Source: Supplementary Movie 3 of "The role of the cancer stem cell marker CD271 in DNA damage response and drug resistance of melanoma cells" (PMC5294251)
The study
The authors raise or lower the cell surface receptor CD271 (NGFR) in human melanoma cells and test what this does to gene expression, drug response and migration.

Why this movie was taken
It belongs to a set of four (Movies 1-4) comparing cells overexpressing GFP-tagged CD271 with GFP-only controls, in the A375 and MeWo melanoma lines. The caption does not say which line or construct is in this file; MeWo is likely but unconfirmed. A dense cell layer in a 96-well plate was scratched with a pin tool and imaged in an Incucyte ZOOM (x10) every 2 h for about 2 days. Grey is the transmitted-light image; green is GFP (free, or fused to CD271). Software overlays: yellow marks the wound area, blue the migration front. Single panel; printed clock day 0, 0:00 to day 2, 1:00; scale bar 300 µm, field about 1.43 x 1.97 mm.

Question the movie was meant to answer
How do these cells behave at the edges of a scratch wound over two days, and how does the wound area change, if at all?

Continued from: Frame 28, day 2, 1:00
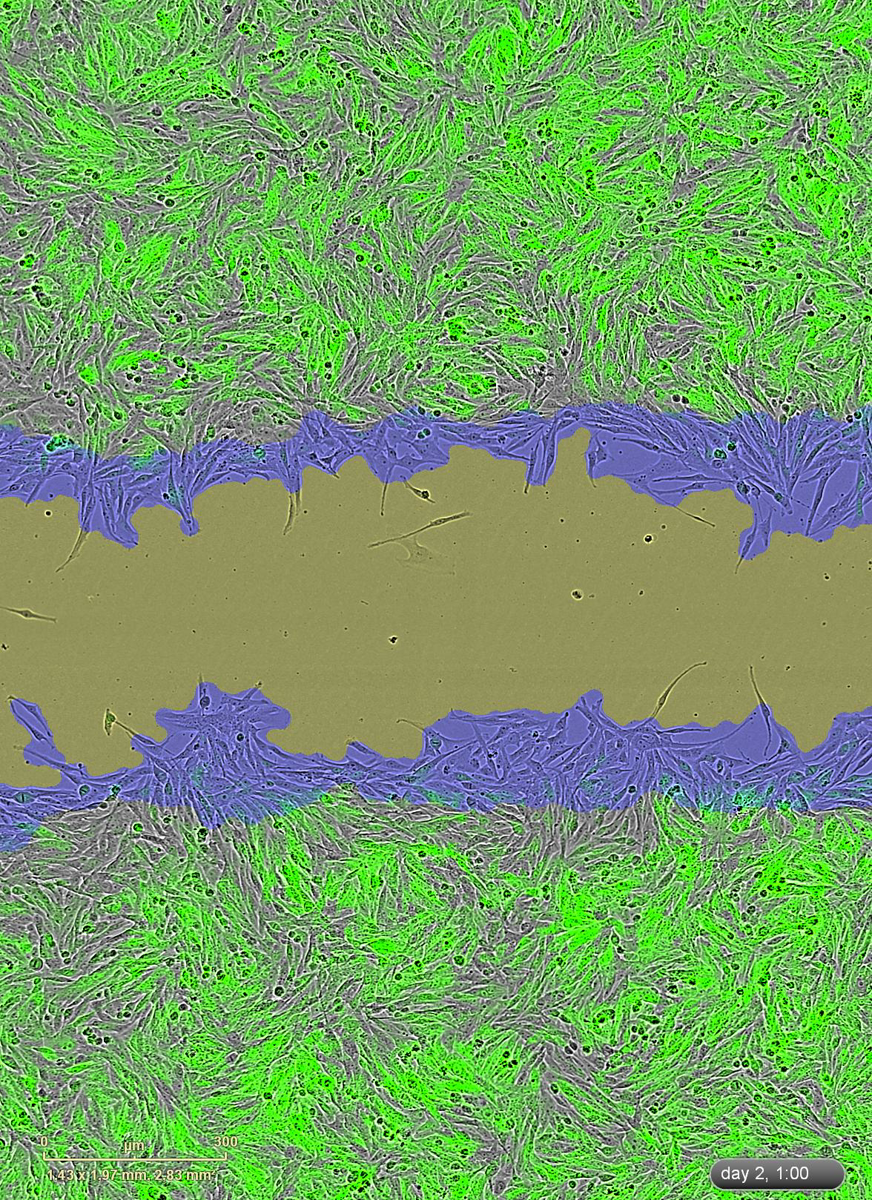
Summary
These melanoma cells enter the wound as loosely attached groups whose leading cells protrude, grip and stall while followers fill in behind, rather than as a tight sheet. At 0:00 the gap averaged 0.63 mm and rounded cells lined its margins. Over the first 7 h cells re-spread, mostly without closing it. From about 7 to 23 h two lower tongues led in turn at 7-9 µm/h, reaching some 120-135 µm, while neighbouring stretches barely moved. By day 1, 3:02-5:01 the upper margin had shed single cells and locally retreated, showing weak cell-cell contact. From 5:01 closure sped up, and by 13:01 the lower front had widened into a plateau about 400 µm across. From 13:01 to 21:01 the upper front did most of the advancing. Rounding followed by paired cells from day 1, 7:01, and at several places near day 2, 0:00, makes division a probable contributor. Meanwhile, cells filled the layer's bare patches and its GFP rose. At 1:00 the gap averaged 0.38 mm and was still open.

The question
The movie answers the question clearly as description: the cells spread and migrate into the wound unevenly and slowly, and its area shrinks by about 40% (0.90 to 0.54 mm²) without closing. Each margin gains on average only about 2-3 µm/h, well below the bursts of its leading groups; the mean gap narrows by about 4 µm/h until day 1, 5:01 and by 5-8 µm/h afterwards. The 15:01 frame shows the local tongues, day 1, 5:01 the breaks in contact, and day 1, 13:01 the widening. It only partly answers how the gap narrows, because migration, spreading and division cannot be fully separated at this interval. It cannot show whether CD271 alters the outcome. In other work, knocking down CD271 slowed scratch closure by melanoma cells (PMC5574914), but construct and line are unconfirmed here. In Movie 4, whose cells look similar, the gap area falls by about 70%, so this wound closes more slowly; one field each, with unknown constructs, cannot say why.

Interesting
The isolated upper spindle stays put from 15:01 to day 1, 13:01 despite open space, then slides its body about 55 µm along the wound by 21:01, after a freed cell has settled against it. Contact may set polarity: isolated neural crest cells of frog embryos make unstable, unpolarised protrusions, and N-cadherin contacts orient them (PMC2913244). But two lower spindles move 40-60 µm into the gap, so open space is no absolute bar. I am fairly confident in the behaviour, less in the cause. Tracking sparse and edge cells, and disrupting N-cadherin, would test it.

GFP deep in the layer rises about 1.6-fold, but it stays near its starting level within about 50 µm behind the original edges, where no overlay dims it. Low expressors may migrate better, or expression may climb with crowding. My confidence in the difference is moderate, in the cause low. Raw fluorescence with tracking of sorted bright and dim cells would separate these.

Cells in the layer point in many directions at 0:00, but by day 2, 1:00 they form patches aligned with neighbours, often not toward the wound. Local alignment over about 100 µm increases modestly from 7 h on. Crowding may align elongated cells, and patches facing the gap could seed tongues. I am moderately sure of the patches and unsure of the link. Orientation maps compared with later local advance, at several seeding densities, would test it.

